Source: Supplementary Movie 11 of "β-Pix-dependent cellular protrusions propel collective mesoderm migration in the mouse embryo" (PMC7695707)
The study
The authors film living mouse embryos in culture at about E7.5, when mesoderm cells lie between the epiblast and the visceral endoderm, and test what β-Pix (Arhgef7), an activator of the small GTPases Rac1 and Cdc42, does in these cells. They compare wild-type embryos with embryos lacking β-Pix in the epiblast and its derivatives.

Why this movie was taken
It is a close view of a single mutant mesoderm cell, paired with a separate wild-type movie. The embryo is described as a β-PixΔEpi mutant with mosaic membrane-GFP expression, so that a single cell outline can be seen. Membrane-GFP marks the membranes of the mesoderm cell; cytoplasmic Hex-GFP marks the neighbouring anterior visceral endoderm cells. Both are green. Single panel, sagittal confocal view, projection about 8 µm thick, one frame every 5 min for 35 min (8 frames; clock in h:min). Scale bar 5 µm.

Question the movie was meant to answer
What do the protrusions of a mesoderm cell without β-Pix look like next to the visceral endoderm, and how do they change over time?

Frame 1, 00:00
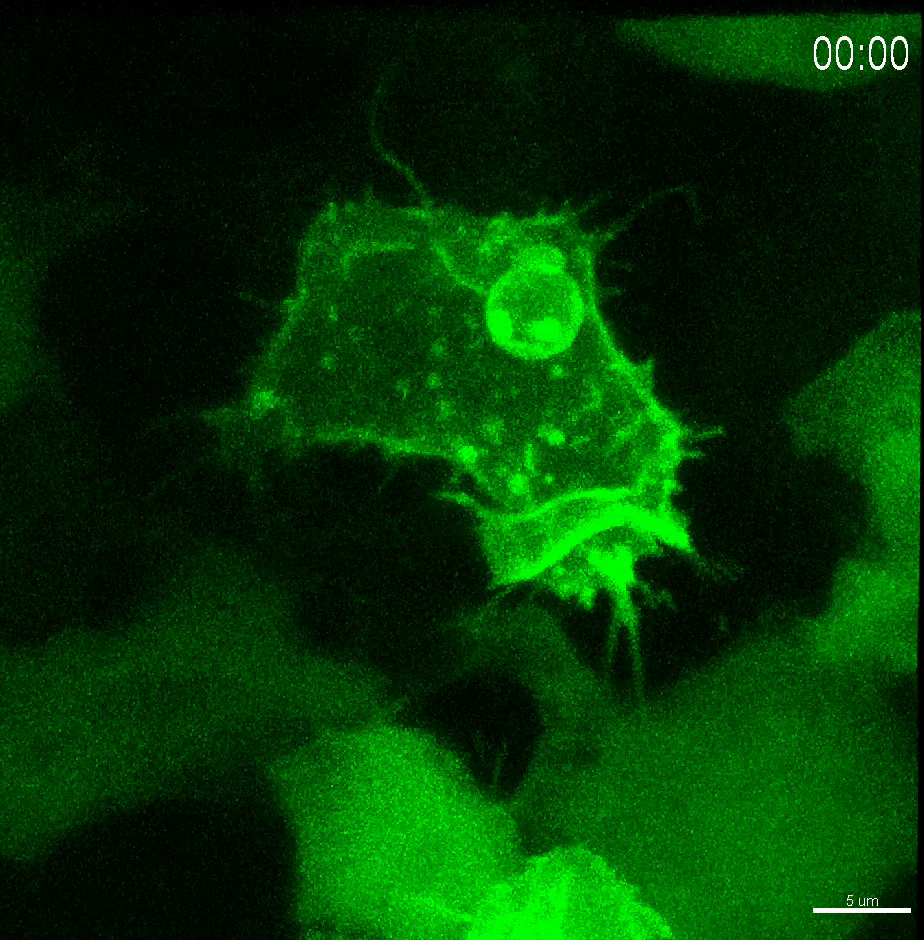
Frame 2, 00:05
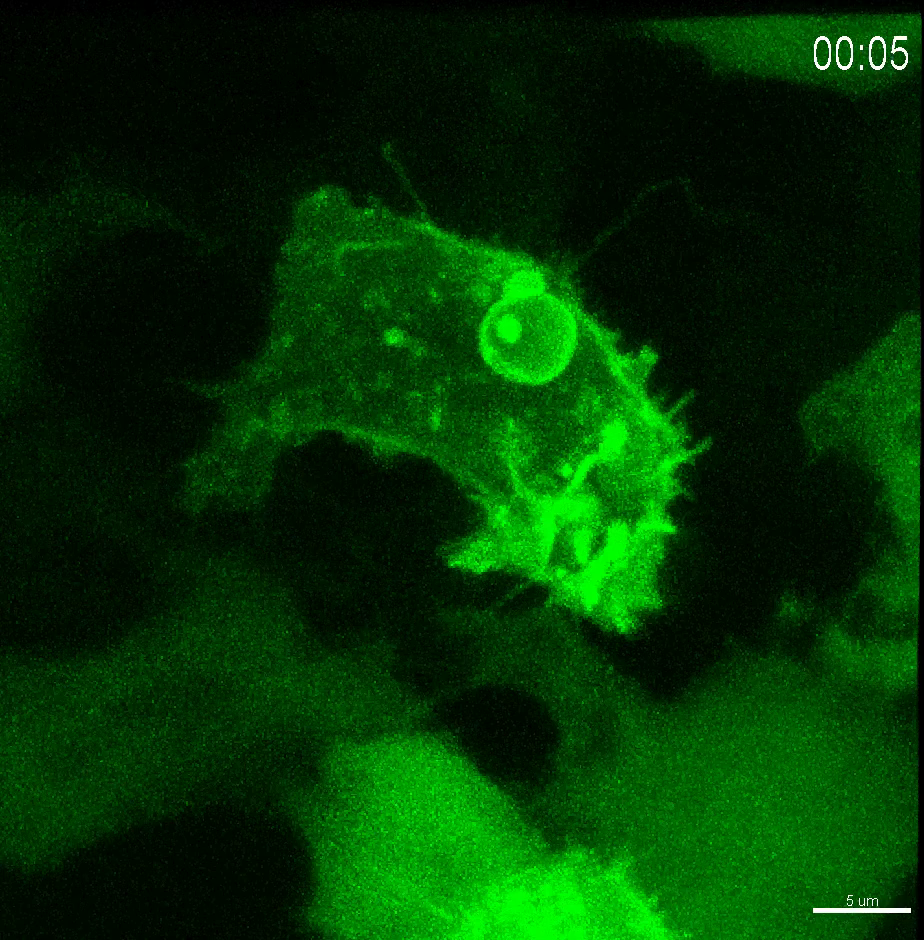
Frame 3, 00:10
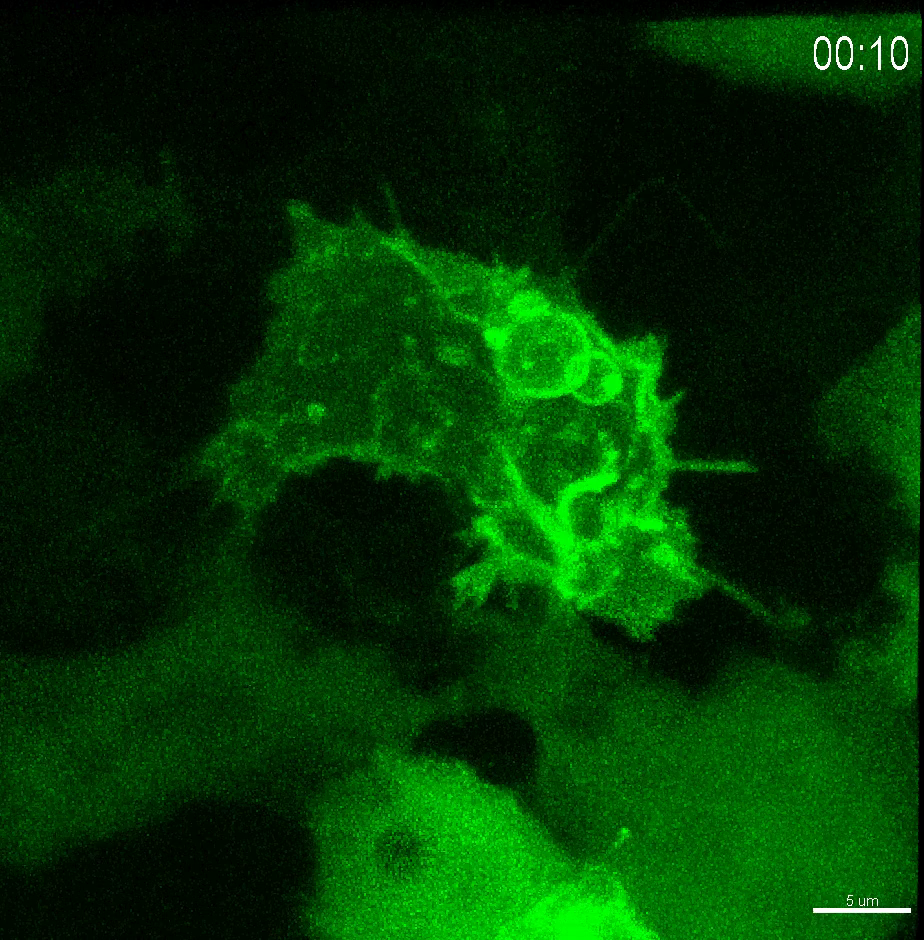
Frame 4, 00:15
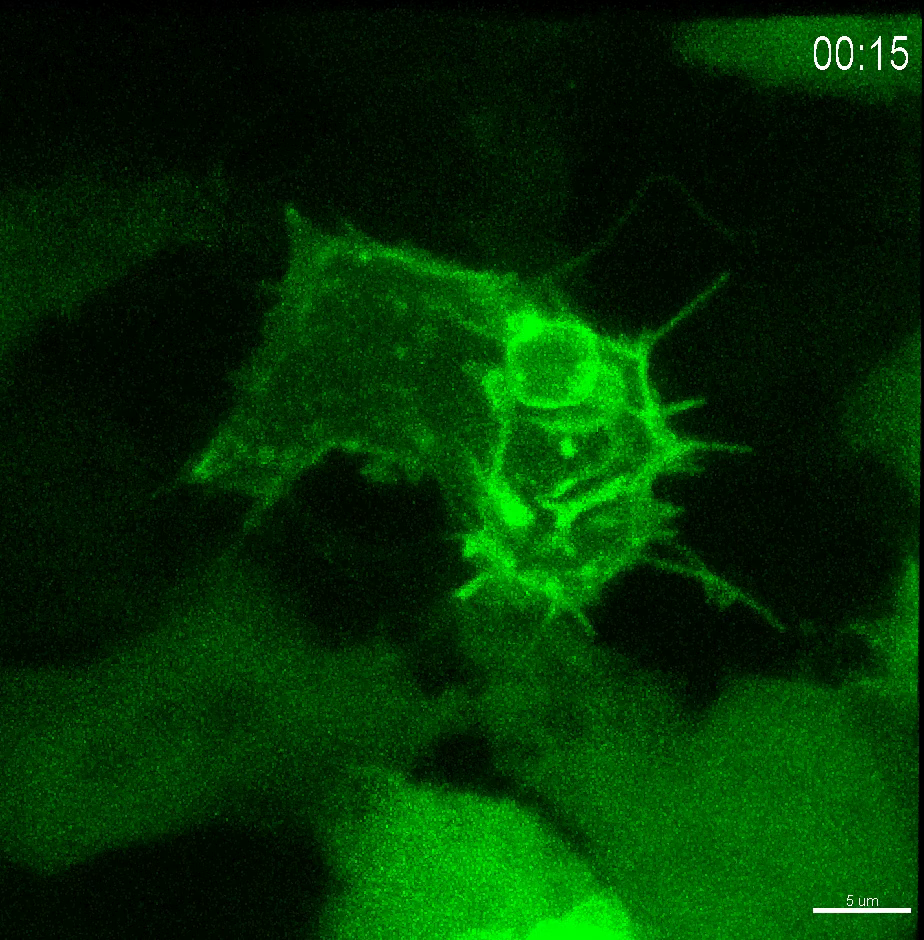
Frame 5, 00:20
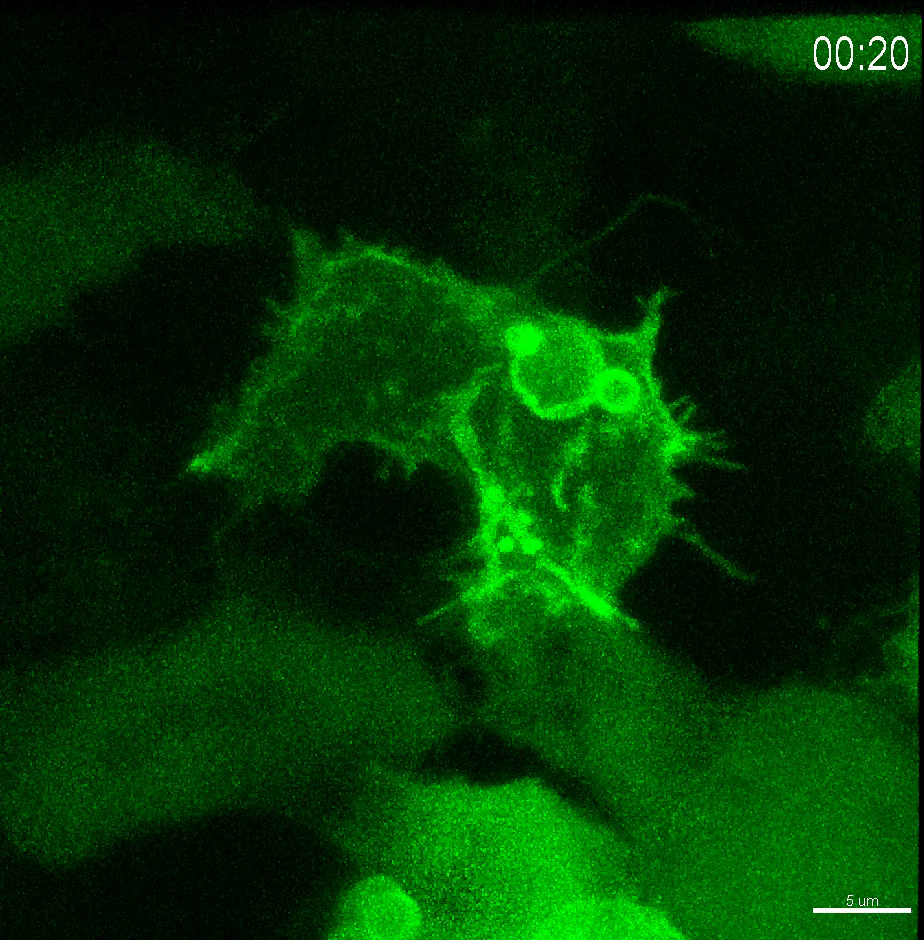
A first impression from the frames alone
A compartment about 5 µm wide keeps its size while the bright bodies inside it disappear and a hazy lumen remains. At 00:00 the compartment holds discrete bright bodies inside or on its rim, and at 00:05 one clear body remains inside. From 00:10 no comparably bright body is evident, yet the ring stays round and near-constant in size to 00:35. Loss of content without shrinkage could be breakdown of an engulfed fragment in a phagosome, or rotation of rim-attached bodies. The lumen often looks brighter than nearby cytoplasm, so the cell may have taken up GFP-containing material, including Hex-GFP cytoplasm from the adjoining endoderm. However, an 8 µm projection adds the top and bottom membranes to the lumen and could produce the same haze. Mesoderm eating endoderm or dead-cell debris is not addressed by the background.

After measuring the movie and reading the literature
Large vesicle keeps size as bright spots move
In one mouse embryo cell, a bubble about 5 µm wide keeps its size through eight frames while bright spots leave its centre but a bright spot stays at its edge, so digestion of swallowed material is possible but not shown.

The tests that would decide this cannot be run: the released movie is an 8 µm projection in one colour, so whether bodies lie in or on the vacuole, what the haze is, and what the compartment is remain untested.

What is seen concerns one vacuole in one cell. A round, membrane-GFP-bounded compartment lies near the convex margin in 8 of 8 frames and travels with the cell. Its crest stays at 4.4-4.6 µm diameter and its outer edge at 4.9-5.3 µm without trend.

The claim about contents is half right. The largest bright patch near the centre is 1.27 and 1.14 µm² in frames 1-2 and at most 0.32 µm² in the other six, though a weaker central spot appears in frame 8. But bright material does not vanish: a saturated patch sits at the upper-left rim in 8 of 8 frames. Its area does not rise steadily, so transfer of the central bodies to it is not shown. Another body appears to go from rim, across the disc, to rim in frames 1-3. Satellite rings touch the vacuole in 2 of 8 frames. Movement of attached bodies explains this as readily as digestion; against it, the late rim body is centred slightly inside the outer edge (r/R 0.80-0.91), so it could be internal.

The haze does not decide. A simulated empty shell gives centre/rim 0.32-0.45; a weakly filled one up to 0.62. The data give 0.6-0.7 raw, which favours some content, and 0.3-0.55 after subtracting cytoplasm, which does not require it. Saturation limits both.

One ring in one of five other movies (mutant Movie 9) has small rings on its rim and puncta in a darker lumen, at about two time points. The wild-type cell of Movie 10 shows none, but wild-type Movie 8 has small rings. These counts support no genotype effect, and EIIA-Cre embryos are described as mosaics.

The authors already arrowed this ring in Supplementary Fig. 3b as accumulation of mGFP vesicles; I found no account of its contents or fate in the passages read. The figure's clock (10, 12, 14 min) conflicts with the movie's (25, 30, 35), so rates are uncertain.

Nearest papers opened are on macropinosomes, which shrink, and on engulfment by blastocyst cells. I favour a stable endocytic vacuole (about 0.5) over a phagosome (about 0.28). Little is new beyond a description of one vacuole.

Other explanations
1. Phagosome digesting a fragment (first reader), about 0.28. For: central bodies in frames 1-2 and not in 3-8; rim body at r/R 0.80-0.91 may be inside; Movie 9 puncta. Against: no uptake event in 8 frames, bright rim material persists, no dimming or shrinkage. No marker or single plane, so not excluded.
2. Uptake of Hex-GFP endoderm cytoplasm, about 0.05. For: lumen brighter than nearby cytoplasm. Against: lumen (150-168) exceeds two of three endoderm patches sampled (80, 51; the third reads 172) and the profile brightens to the rim. Same colour, so not testable.
3. A membrane-GFP fragment, bleb or debris above or below the cell, about 0.12. For: only a projection exists. Against: stays within the cell outline in 8 of 8 frames.
4. Other, about 0.05. Projection of top and bottom membrane probably adds to the haze but cannot make the ring. Nucleus unlikely from size and bright membrane-GFP rim (inference).

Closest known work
Nearest: PMC7695707 (source, opened): the same ring arrowed as an mGFP vesicle. Left as new: only a description, in one cell, of constant size while central bodies go and a rim body stays.
PMC9203271 (opened, passages): macrophage macropinosomes are large vacuoles that shrink by ion efflux, which facilitates budding. Same: large vacuole with vesicle traffic proposed. Different: ours does not shrink, another cell type, no fluid tracer.
PMC8085119 (opened, passages): mouse blastocyst cells engulf apoptotic neighbours, with active RAC1 at phagosome-like structures; its introduction also cites engulfment by epiblast cells. Different: stage, and stained corpses.
PMC6450669 (opened, passages): mosaic membrane imaging of mouse mesoderm; the words searched found debris specks only.
PMC8325962, PMC4179697, PMC11906356 (abstracts only): macropinosome tubulation, maturation, and blebbisomes.

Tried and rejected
All bright bodies disappear: rejected, rim patch in 8 of 8 frames. Haze as proof of content: rejected, an empty simulated shell gives haze too. Rim body growing steadily by taking up central bodies: not supported, area is not monotonic and frame 7 is a merged blob. Mutant-specific: not testable, 1 mutant cell with a clear ring against 1 wild-type cell in Movie 10 and 1 in Supplementary Fig. 3a without. Automatic edge mask failed (edge dimmer than interior) and was replaced by row profiles. Integrated body intensity not used because of saturation. Movie 9's 180 frames hold about 25 time points.

